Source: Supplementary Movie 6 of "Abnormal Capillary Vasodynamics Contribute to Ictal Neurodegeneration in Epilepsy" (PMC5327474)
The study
The authors image small blood vessels in the brains of living epileptic and control mice (Kv1.1 knockouts and wild-type littermates; kainic acid-treated and untreated or sham mice), and ask how capillary flow, the mural cells on capillary walls and neuron death are related.

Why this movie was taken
The hippocampus is too deep for two-photon microscopy without significant brain trauma, so the authors used in vivo two-photon imaging of parietal cortex to see capillaries and mural cells at high magnification. The mouse is anaesthetised, was treated with kainic acid and is seizing. Green is 2MD fluorescein dextran in the blood serum, so it shows the inside of the vessel. Red is 10 kD fluorescent dextran injected earlier into the tail vein to label mural cells; some of these cells hold the dye in vacuoles. The white line marks where vessel width was measured. Single panel; the printed clock runs from 0.00 to 26.00 min. No scale bar is visible in the frames supplied, and the frame interval is not stated.

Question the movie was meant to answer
Does the width of the capillary change over time near the labelled mural cell, and if so, where, when and how fast?

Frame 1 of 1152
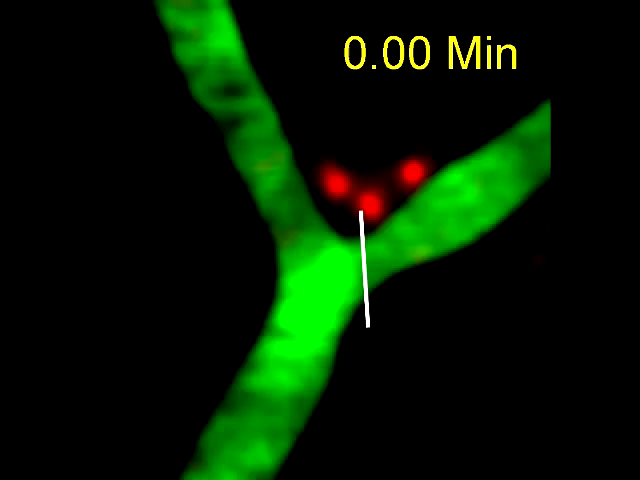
A cortical capillary splits here into three segments, and a mural cell, probably a pericyte, sits in the crotch between two of them. The endothelial tube keeps the large fluorescein dextran in the plasma, so the dye outlines the open lumen and not the wall. The mural cell appears only as three dextran-loaded spots, probably vacuoles, so its body and the processes that would wrap the tube are unseen. In other work, pericytes contract when calcium rises and actomyosin tension increases, and relax in response to signals from active neurons, which normally raises local flow. At a branch point, a small change in radius can redirect red cells, because resistance rises steeply as radius falls. The experiment asks whether this control turns to constriction beside the mural cell during a kainate seizure.

At time zero all three segments are open and filled with plasma. Darker bands across the lumen are probably red cells excluding dye, though one frame cannot show whether they are moving. The measured branch is already narrower at its mouth, next to the nearest spots, than farther along. That could be standing mural tone, early constriction, or simply branch anatomy; since the animal is already seizing, this is not a pre-seizure baseline.

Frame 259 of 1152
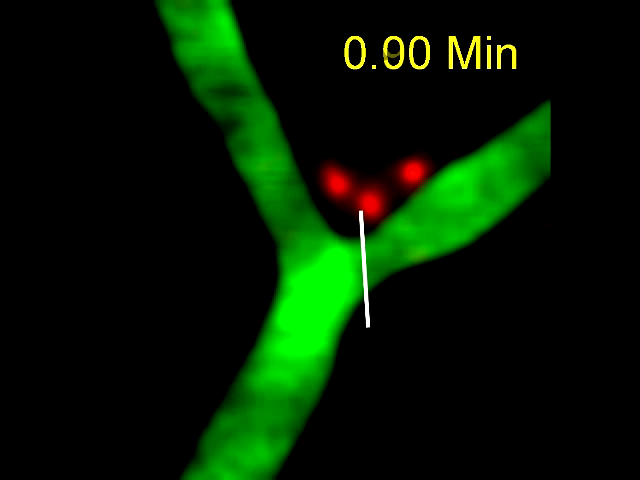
The mural cell cannot yet be judged, because almost all of this interval is one held scan. The clock stays at 0.00 and the plasma bands, walls and vacuoles are identical until a single frame in which the clock reads 0.90 min. That frame softens the bands as if two time points were blended, and its walls and vacuoles lie close to where they were. An unchanged outline therefore says nothing about contractile tone over time, and the narrow mouth is still explained equally well by standing mural tone or by branch anatomy.

The unchanged dark bands do not mean that red cells have stalled, for the same reason. Their change in the blended frame is the first, weak sign that cells have moved between scans. Plasma fills the branch continuously, so the lumen is open, but patency alone does not show that red cells are passing.

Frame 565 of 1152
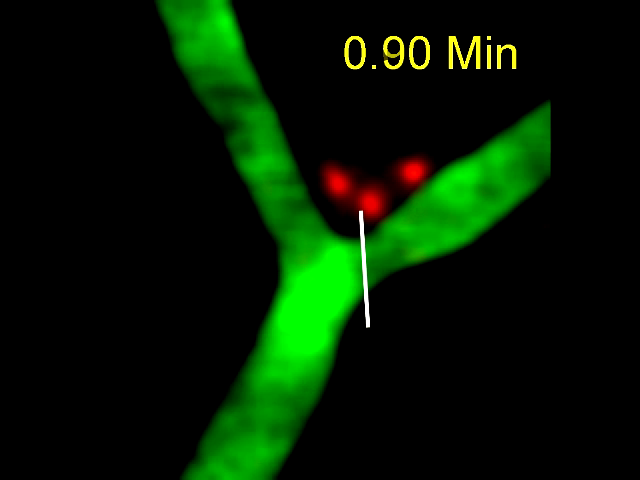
The capillary holds its calibre beside the mural cell from 0.00 to 0.90 min, as far as one new scan can show. The measured mouth looks at most slightly slimmer, which is within the variation seen from scan to scan, and the dextran-loaded vacuoles stay beside the wall. No clear contraction or relaxation is visible. The first scan was simply held again until the end of the interval, so only now does the recording advance.

Inside the tube the plasma pattern has changed: a darker patch now interrupts the dextran in the measured branch, and the bands in the other two segments are rearranged while the walls stay put. Red cells probably shifted between the scans, but this frame still blends the two time points, so neither flow speed nor stalling can be judged. Any seizure-driven constriction must be slower than this interval or come later.

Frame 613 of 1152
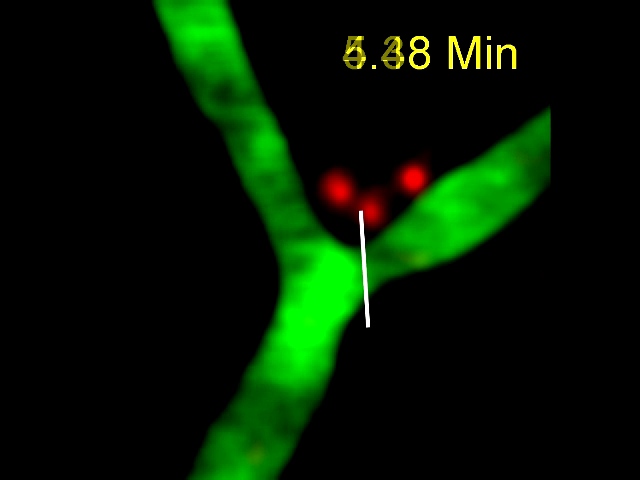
The mural cell may be starting to tighten the mouth of the measured branch, but the change is too small to call a constriction. As the clock runs from 0.90 to about 5 min, the lumen there looks slightly slimmer, mostly because the wall in the crotch sits closer to the opposite wall. The vacuoles move with that crotch wall, as they would if the cell pulled it inward. However, the more distant part of the branch shifts the same way and stays wide, so tissue drift or a small focus change explains much of this. The mouth also varies between scans, and red cells excluding dye can blur its edge.

Plasma bands rearrange in all three segments, which suggests that red cells are still moving. With time points about 0.9 min apart, cells could cross unseen many times, so speed and brief stalls remain hidden.

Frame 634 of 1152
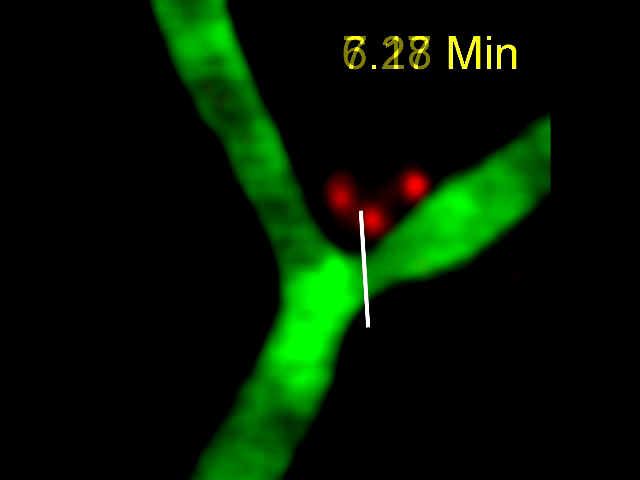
The mural cell does not tighten the measured branch any further between about 5.4 and 7.2 min. Its mouth beside the vacuoles keeps roughly the same calibre, and the wider stretch beyond it stays open. The crotch wall and the opposite wall move the same way, carrying the vacuoles and the more distant branch with them. A contracting cell should bring the two walls together, so this is mainly tissue drift, which weakens the earlier hint of early tightening. The measuring line stays put, so it now crosses a slightly different part of the mouth.

Plasma dextran fills the mouth more evenly as the dim patch there clears, probably because red cells moved between scans; that patch may have made the lumen look slimmer before. A faint signal now joins two vacuoles, possibly dye in the mural cell's cytoplasm, but a small focus change could also reveal it. Any seizure-driven constriction is still too small or too slow to see.

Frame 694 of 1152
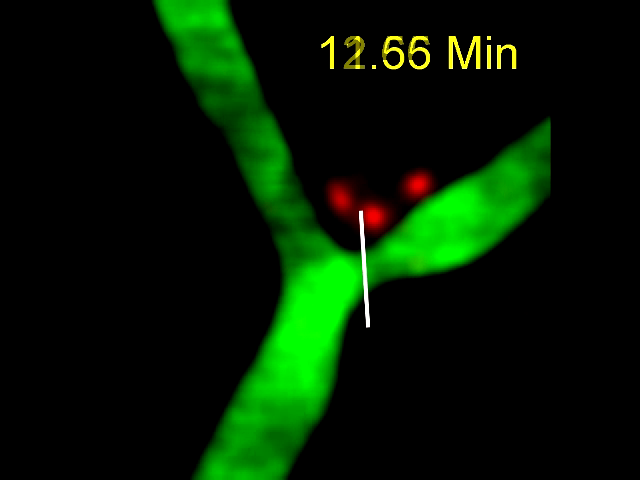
The mural cell now appears to be constricting the mouth of the measured branch, locally and in steps. Between about 7 and 12.6 min the neck first slims by roughly a seventh near 9 min, partly recovers by 11.7 min, and is slimmer by about a fifth at 12.55 min, matched by anatomy. The wall opposite the vacuoles comes in toward the crotch, while the wider stretch beyond keeps its calibre. Converging walls beside an unchanged neighbour fit a mural process tightening around the tube better than the drift that explained the earlier shift, though a tilt is not excluded. A faint dye spot at the opposite wall might belong to such a process, but could be uptake by another cell.

A course of minutes suggests building tone, probably calcium-driven actomyosin contraction, rather than a brief twitch. Plasma still fills the mouth. At 11.7 to 12.6 min the segment below the junction brightens and also looks wider by about a fifth. More plasma and fewer red cells in the focal plane could brighten it; real dilation or a focus change could widen it. Neither establishes slowed or blocked flow.

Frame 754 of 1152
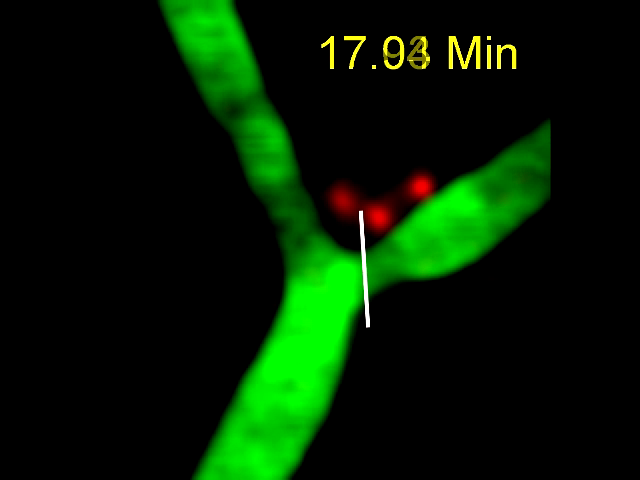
The mural cell now drives the strongest constriction so far, then lets go. The mouth of the measured branch keeps closing from 12.6 min, and near 15.2 min its neck is only a little over half its early width, a loss of about 40%. It is still tight at 16.14 min. One scan later, at 17.04 min, most of the width is back, and by 17.9 min the neck is as wide as in the first minutes. Closing took about 4 min; most of the release took less than one.

The outer wall does most of the moving, in toward the crotch and back out, while the crotch wall and vacuoles stay nearly still and the wider stretch beyond keeps its calibre. A local, reversible neck like this fits actomyosin tension in an unseen mural process, slow to build and quick to fail. Drift across the line cannot explain it. A focal tilt could add to the dim, thin look near 15 to 16 min, but the neck was already a third narrower at 13.5 to 14.4 min while still well filled with plasma. The lumen never closes, although resistance in so short a neck would still rise several-fold.

In the third segment a dark band and a dim stretch near the junction persist across scans. Red cells may be lingering there, or the lumen may be partly out of focus.

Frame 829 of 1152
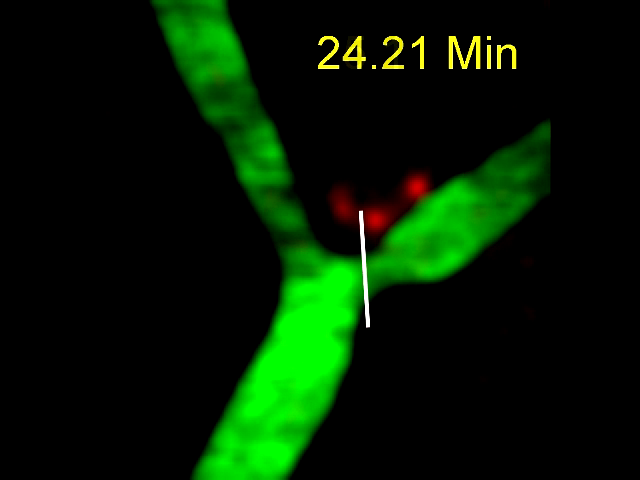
The mural cell leaves the mouth of the measured branch open for most of this interval, then tightens it slightly again. After the release at 17.9 min the neck stays close to its early width through 23.3 min, with only small scan-to-scan changes. At 24.2 min it is slimmer by about a seventh, with both walls drawn a little toward each other while the wider stretch beyond keeps its calibre. This is a single scan and far weaker than the pinch at 15 to 16 min, so it could be a small new rise in actomyosin tension or tissue distortion, because the third segment swings sideways and the crotch flattens.

Plasma dextran still crosses the mouth. The third segment becomes very dim beside the junction near 19 to 20 min, but its internal bands change and brighter plasma patches appear later, which argues against one fixed red-cell plug. The vacuole nearest the third segment dims and elongates, though its shape varies between scans, and faint dye still links the other two, probably through the mural cell's cytoplasm.

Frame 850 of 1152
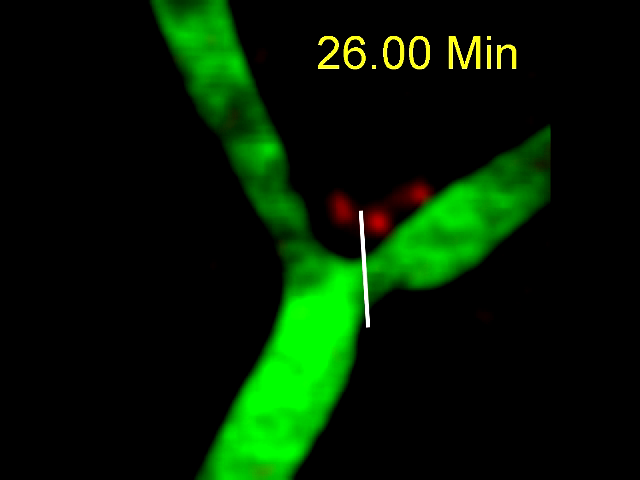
The mural cell lets the mouth of the measured branch widen back by 26.00 min, the end of the stated recording. The slight narrowing at 24.2 min is still partly present at 25.1 min, and by 26.00 min the neck is again about as wide as in the first minutes, though still narrower than the stretch beyond it, as it was from the start. The opposite wall moves away from a nearly stationary crotch wall. The outer vacuole shifts the same way, so drift adds to the change along the fixed line. The dip at 24.2 min was therefore brief, either a small pulse of mural tension or scan-to-scan variation.

Plasma still fills the mouth, which stays dim along its outer side. In the third segment, the dim stretch beside the junction fills in while a darker patch appears at the junction itself. Red cells are probably still shifting there rather than forming a fixed plug, though their speed remains unknown. Dye again links the middle and outer vacuoles, consistent with one mural cell.

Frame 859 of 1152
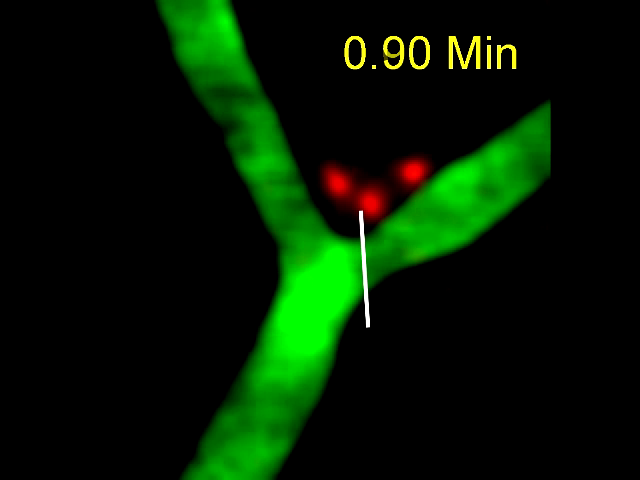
The mural cell has not just acted on the capillary. The clock falls from 26.00 to 0.90 min, so the recording has started again, and the apparent change reverses a comparison between the end and the beginning. Tissue drift moved the whole junction and its vacuoles between those times, so the mouth must be matched by anatomy, not by the fixed line.

Matched that way, the neck is practically as wide at 26 min as at 0.90 min, and the stretch beyond it has the same calibre too. The constriction near 15 min was therefore fully or almost fully reversed by the end. What does differ is elsewhere: the outer wall has a sharper shoulder at the end, the third segment is slimmer and dimmer near its junction, and the segment below is wider by roughly a fifth. The vacuoles have lost more than half of their signal. Local mural tension could slim the third segment, but a change in tilt or focus, together with bleaching, could explain much of this.

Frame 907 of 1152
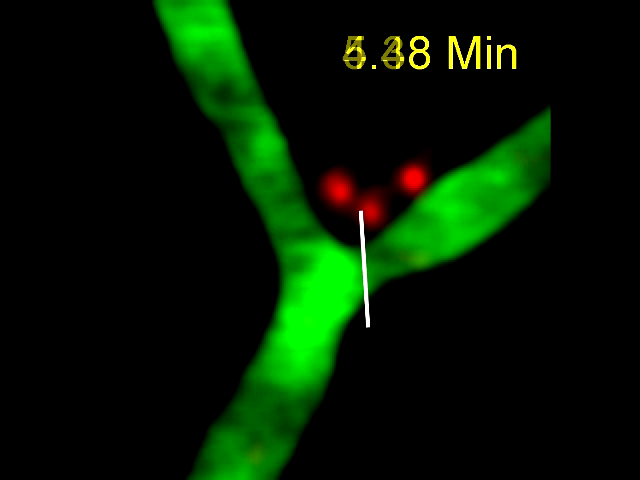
The mural cell shows at most a slight tightening in this replay of about 0.9 to 5.4 min, so it adds no new seizure time and no independent test. Along the fixed line the lumen looks slimmer because the crotch wall comes closer while the opposite wall moves less. The vacuoles and the wider stretch drift the same way, however, and when the mouth is matched by anatomy it keeps nearly the same calibre. The outer wall already forms a slight shoulder by the end of this interval, so that shape alone does not report a contraction.

A faint dextran spot stays at the outer wall beside that shoulder throughout. It could mark a mural process wrapping the tube, but uptake by another cell is equally possible, and its presence from the start means it does not report a contraction.

Plasma brightens through the mouth near 3.6 min and then dims again, probably as red cells pass or linger between scans, so the lumen remains open.

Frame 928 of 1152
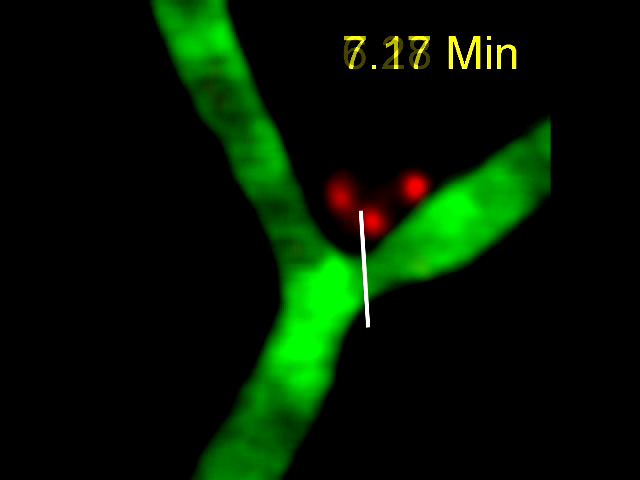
The mural cell produces no net change in the capillary's calibre as the replay runs again from about 5.4 to 7.2 min, so this is the same stretch of seizure already described, not a repeat response. The crotch wall, the opposite wall and the vacuoles all drift the same way. Matched by anatomy, the mouth stays about as wide, and the stretch beyond it stays open. Steady tone and fixed branch anatomy remain equally possible.

The dextran spot at the outer wall fades near 6.3 min and returns by 7.2 min, so it is not a constant feature. A similar faint spot in the segment below the junction disappears over the same scans. Slight focus changes or weak signal could explain both, which weakens the case for a wrapping mural process.

Plasma clears the dim patch at the crotch side of the mouth and later brightens the wider stretch, probably because red cells redistribute between scans.

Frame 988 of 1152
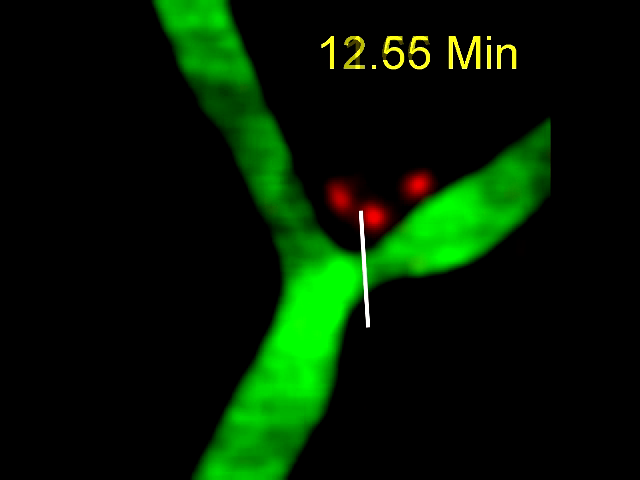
The mural cell begins to tighten the branch mouth here, but this is the 7.2 to 12.6 min stretch replayed, so it is not an independent response. The outer wall moves toward the crotch in an uneven, scan-to-scan way: the neck slims near 9 min, recovers partly by 11.7 min, and is narrowest at 12.55 min, where the outer shoulder is sharpest. Matched by anatomy, which removes the drift, the loss is about a fifth of the lumen, while the wider stretch beyond does not change.

Plasma dextran brightens late in the segment below the junction, which also looks wider, and in the wider stretch of the measured branch, yet the mouth between them stays dimmer. A thinner lumen there would do this, but red cells in the mouth or a tilt in focus could too. Fewer red cells probably occupy the brighter stretches, though flow speed stays hidden.

The faint outer-wall spot comes and goes, and a similar tint appears within bright plasma near 10 to 12 min. Spillover between dyes may explain both, further weakening the case for a mural process.

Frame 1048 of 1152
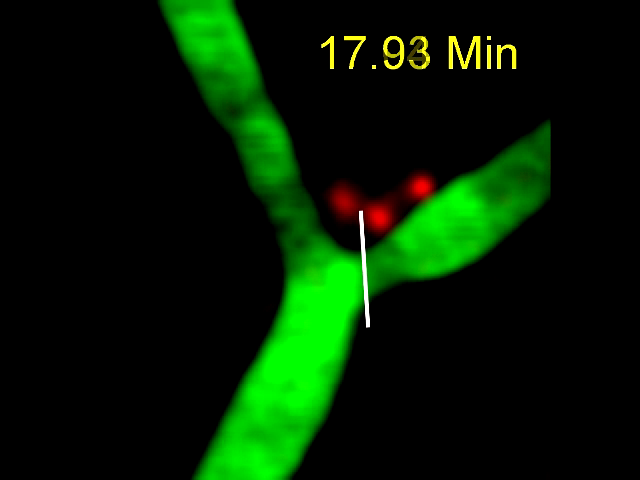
The mural cell's main constriction of the branch mouth plays again here: it deepens to its tightest near 15.2 min, holds to about 16.1 min and then releases. It is the earlier stretch replayed, so it adds no independent evidence, but the size and timing can be checked. Matched by anatomy, the neck loses about 40% of its early width. Most of that returns between 16.14 and 17.04 min, and all of it by 17.93 min, when the sharp outer shoulder has softened.

The outer wall swings in and back out, while the crotch wall hardly shifts and the stretch beyond keeps its calibre, so this is a true local change in the neck and not drift across the line. A gradual rise and sudden loss of actomyosin tension would do this. A focal tilt could exaggerate it, because the mouth is dimmest at 15 to 16 min, but the neck is already slim at 13.5 to 14.4 min while plasma there is still bright. The mouth never empties.

The third segment dims near the junction from about 15 min and is patchy by the end, probably because red cells linger or pass there, while the segment below stays bright with plasma.

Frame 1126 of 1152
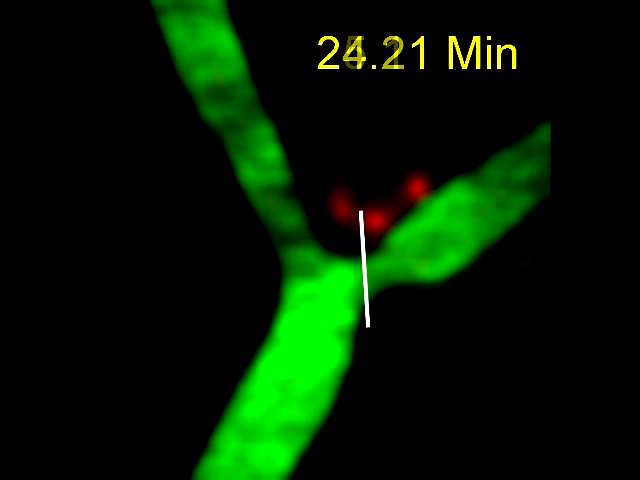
The mural cell leaves the branch mouth open for most of this replayed stretch and narrows it slightly by about 24 min. The neck stays near its early width from 17.93 through 23.3 min, with small scan-to-scan variation that does not amount to separate contractions. At 24.2 min it is slimmer by about a seventh, with the crotch wall and the outer wall each moving a little inward while the wider stretch beyond keeps its calibre. A small renewed rise in actomyosin tension could do this, but it rests on one scan, and the third segment also swings away and flattens the crotch, so tissue distortion remains possible.

The third segment stays dim near the junction, darkest around 19 to 20 min, yet its dark patches rearrange and plasma reappears beyond them, so red cells are probably shifting there rather than forming a fixed plug.

The vacuole nearest the third segment elongates, and its shape varies between scans, so it does not report contraction.

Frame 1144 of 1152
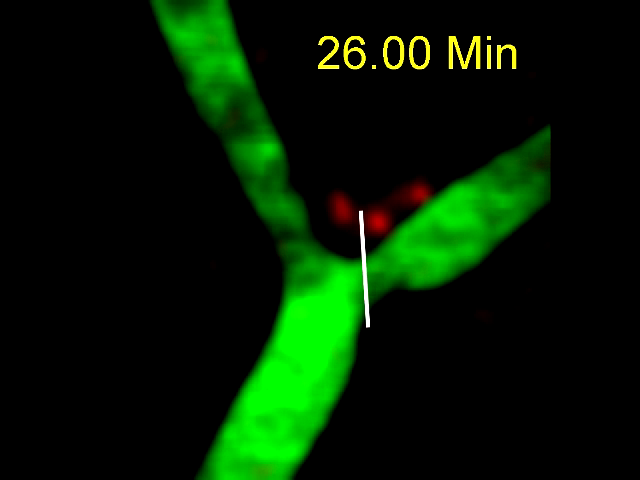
The mural cell eases the slight pinch on the branch mouth in the last two minutes of this replayed recording. From 24.2 to 26.00 min the outer wall moves away from a nearly stationary crotch wall, and the neck returns to about its early width, still much narrower than the stretch beyond, as it was at the start. A small loss of actomyosin tension would fit, yet the outer vacuole and the wall below the junction shift too, so drift or tilt could account for some of it.

Plasma turns patchy in the mouth as it broadens, so dimness there does not always mean a slim lumen; red cells are a likely cause now. In the third segment plasma refills the dim stretch while the junction end darkens, again suggesting shifting cells.

Overall, the movie supports one clear constriction beside the mural cell, building over minutes to about 40% near 15 min and released within about two, and one much smaller dip near 24 min. It shows neither closure nor a lasting plug, and without a pre-seizure baseline it cannot show that the seizure caused it.

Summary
Endothelial tubes carry plasma and red cells through this cortical branch point. Mural cells, such as the probable pericyte in the crotch, are known from other work to contract when calcium rises and to narrow the capillary beneath them (PMC9057602). Here that cell shows only as dextran-loaded vacuoles, so its contractile processes and calcium are unseen.

All three segments were open at 0.00 min, and the measured branch was already narrowest at its mouth beside the cell. Up to about 8 min the neck kept its calibre while walls and vacuoles drifted together. It then slimmed in steps, by a fifth at 12.55 min and by about 40% near 15.2 min. It was still tight at 16.14 min, mostly released by 17.04 min and back to its early width by 17.9 min. It stayed open afterwards, apart from a dip of about a seventh near 24.2 min that eased by 26.00 min. Plasma never left the mouth, and shifting dark patches suggest moving red cells. After 26.00 min the recording replayed.

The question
Yes, the width changes. The change is local to the mouth of the branch beside the labelled cell; the lumen a short way beyond keeps its calibre. Along the fixed line the width about halves, from 0.00 min (frame 1) to 16.14 min (frame 739), and is back to its starting value by 26.00 min (frame 849). Matched by anatomy, which removes drift, the loss is about 40% (frame 729). Closing takes about 4 min after 11.7 min (frames 689 to 729); most of the release takes less than one 0.9 min step (frames 739 to 749). Frames 859 to 1144 replay this and are not independent evidence. Tilt may exaggerate the thin, dim neck at 15 to 16 min, but the neck is already a third narrower at 13.5 to 14.4 min while well filled. One seizing animal without a baseline, and one unlabelled contractile process, cannot show that the mural cell or the seizure caused it.

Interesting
First, the neck closes slowly and opens fast. In a companion recording from an epileptic mouse hippocampus, an occluded capillary also opens quickly and narrows again slowly, although within seconds. Tension may build against blood pressure and then fail. Confidence is moderate for the time course and low for the cause. Faster scans with a pericyte calcium reporter would test it.

Second, the segment below the junction brightens and widens by about a fifth at 11.7 to 12.6 min, as the neck begins to close, and stays so after the neck reopens. Back-pressure from the pinch should have reversed with it, so local relaxation or a focus change is likelier. Confidence is low. Volumetric diameters with line scans of red cell velocity would separate these.

Third, the third segment slowly slims and dims beside its vacuole from about 7 min on, and does not recover with the measured branch. Other work shows that one pericyte can wrap several branches at a junction and constrict them separately or together (PMC13345136). Confidence is low, since the segment swings sideways and its dim stretches hide its edges. The vacuoles also lose more than half of their signal by the end, probably through bleaching, focus or loss of dye. Stacks with a membrane-labelled pericyte, compared with untreated mice, would tell.

